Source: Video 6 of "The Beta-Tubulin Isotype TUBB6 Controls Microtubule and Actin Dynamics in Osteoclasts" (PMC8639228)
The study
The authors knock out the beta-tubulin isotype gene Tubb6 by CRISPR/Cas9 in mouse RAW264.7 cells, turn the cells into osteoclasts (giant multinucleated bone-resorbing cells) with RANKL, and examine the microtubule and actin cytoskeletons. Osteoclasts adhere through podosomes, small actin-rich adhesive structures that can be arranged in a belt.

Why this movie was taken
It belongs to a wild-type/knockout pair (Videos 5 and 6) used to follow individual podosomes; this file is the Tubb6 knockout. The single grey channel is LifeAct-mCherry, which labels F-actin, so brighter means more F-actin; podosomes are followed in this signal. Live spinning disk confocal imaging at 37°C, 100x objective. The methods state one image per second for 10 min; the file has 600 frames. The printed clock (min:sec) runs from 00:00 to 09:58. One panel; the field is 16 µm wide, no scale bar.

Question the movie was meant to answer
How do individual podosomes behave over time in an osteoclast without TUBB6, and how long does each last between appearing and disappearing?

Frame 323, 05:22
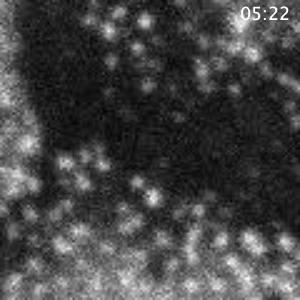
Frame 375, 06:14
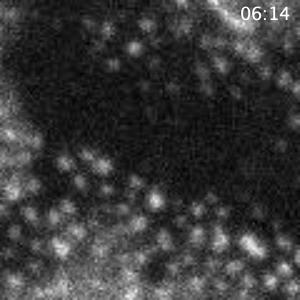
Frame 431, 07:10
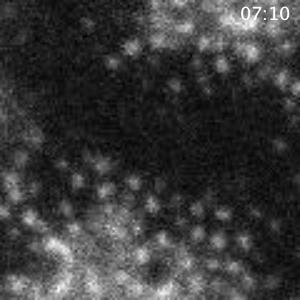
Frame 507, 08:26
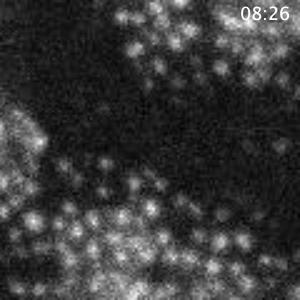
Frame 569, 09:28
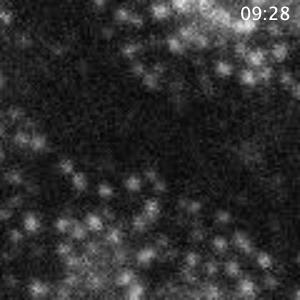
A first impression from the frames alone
A podosome elongates into a smooth bright arc and then collapses. Frames: a compact core elongates from about 06:32-06:50, forms a continuous curved arc around a dark pocket by 07:10-07:41, is among the brightest structures in the field, flattens at 07:58 and is nearly gone by 08:15. It looks more continuous than a row of separate cores. Inference: it could be a nascent podosome ring or rosette that fails to close, the rim of a membrane cup or endocytic structure, or an actin wave stopped at a boundary. Knowledge: podosome rings precede belts in osteoclasts, so an aborted ring in a cell perturbed in microtubules would matter, although one event cannot link it to TUBB6.

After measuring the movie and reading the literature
Neighbouring actin dots briefly join into an arc
In one osteoclast lacking the tubulin TUBB6, an actin adhesion dot lengthened for about a minute and a half into a bright curved bar beside an actin-poor gap, and ended as separate dots; one similar but dimmer arc was found in the one normal cell filmed the same way.

Untested first: with a single F-actin channel, one knockout cell and one wild-type cell, neither the cause of this arc nor any link to TUBB6 can be tested.

Osteoclasts adhere through podosomes, actin dots that assemble, crowd and disassemble within minutes. The first reader saw one dot stretch into an arc around a dark pocket and vanish, and suggested a failed podosome ring, a membrane cup or a stalled wave.

The arc is real. A dot 0.9-1.0 µm long until frame 395 becomes a bar 1.7-1.8 µm long at frames 431-461 and about 2.5 µm at 485-491, then loses its bar form by 497 while its right end persists as a round podosome to at least frame 521. Background and saturation are clean. The bar lines only the upper side of the pocket; a gap separates it from the lower arm. The pocket was darkening beforehand and stayed dark.

At first the bar lengthens with one resolved peak; a second is resolved from frame 445, and separate peaks remain after 493. The bridge between the cores is at the 87th-92nd percentile of similarly spaced pairs, so smooth but not unique. Yet two cores of median width at this spacing should show a deeper dip than measured, so blur alone is probably insufficient and extra actin or unresolved cores are needed.

One similar arc appears in the wild-type partner movie and resolves into separate peaks. It is dimmer and its cores lie closer, within blur, so the match is one of shape rather than a strict replicate. It does show that arcs of this shape need not require loss of TUBB6. The belt movies are too coarse.

Two supports weakened on checking. Neighbouring podosomes correlate with the arc at 0.9 or more in 14 of 24 nearby sites against 12 of 52 farther ones, but 12% of random wild-type sites do so as well. An early chain of cores in this movie stays a row of discrete peaks.

The best reading, about 55%, is transient joining of crowded cores and intervening actin, based on two arcs in two cells. A wave or cloud front held at the pocket border is the main rival, about 22%, because haze gathers at that border during the arc, though no clear travelling front is seen. A failed ring is less likely: the paper's rings are several times larger.

The nearest opened paper, PMC1779809, gives the core packing and shared cloud; PMC5979552 says fusion and fission are frequent. The source passages and the figures opened do not report the event. It is a real but modest example of known podosome behaviour.

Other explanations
1. Actin wave or cloud front held at the pocket border, about 22% (raised). For: beside the pocket haze rises at about f405-424 and its maximum then sits at the border, x 3.5-3.8 µm at f424-472, before leaving by f484; the haze edge stands at 3.0-3.2 µm until f424, shifts to 2.6-2.8 and retreats after f484. Haze best-correlates 32 s ahead of the arc (r=0.60, inside the null range). Against: the haze rises almost at once over more than 1 µm with no clear travelling front, the border reading may include arc light spread by the filter, and the difference maps are patchy. It can coexist with the best reading.
2. Aborted podosome ring, about 12%. For: upper and lower arms outline a C about 2.5 µm across. Against: persistent gap, no expansion, and the pocket precedes and outlives the arc. The paper's Figure 1D rings measure roughly 7-15 µm by eye from its bar, with many cores.
3. One podosome stretching without added cores, about 6%. For: single peak to f437. Against: later peaks.
4. Rim of a membrane cup, about 4%. No closure or shrinkage of the pocket; no marker, so not excluded.
5. Artefact, about 1%.
TUBB6 effect: not supported. Persistent elongated tracks 8 in knockout, 11 in wild type, in one cell each with different podosome density (89 and 137 per frame); this is not a test of genotype.

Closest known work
Nearest, opened at passages: PMC1779809. Osteoclast podosomes on glass and bone: cores 750 nm apart in clusters sharing an actin cloud, 480 nm with interconnecting fibres in sealing-zone-like structures; clusters said to develop by fission. Same: packing and inter-core actin. Differs: mainly fixed/SEM, no minute-scale bar. PMC5979552 (opened at passages): review stating that osteoclast actin assembly often shows fusion and fission and likening it to actin waves; no individual arc measured. Left as new: only a timed description of one arc of about 2.5 µm in a knockout cell, with one wild-type counterpart.
Also opened at passages: PMC5550915 (brief bulk actin flow in RAW264.7 podosome clusters, rings and belts), PMC12111861 (actin-wave review), PMC12509757 (ARHGAP10 follow-up, ring stability). Not opened, search openings only: PMC5765046 (rosette fission), PMC9329332 and PMC7616836 (phagocytic podosomes, stalled-wave cups).

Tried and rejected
A loose elongated-object census gave 450 hits in knockout and 836 in wild type and does not discriminate. The stricter census linked the arc only partly (f443-497) and some wild-type hits are haze patches on viewing, so counts are not used for genotype. My first use of neighbour correlations of 0.9 or more was dropped as strong evidence after the null (12% of random wild-type sites reach 0.9). My first use of the early knockout chain as a joined bar was withdrawn. No two successive frames are identical, though only about 300 of 600 are said to be distinct; true sampling may be 2 s, which does not affect an event of over a minute.

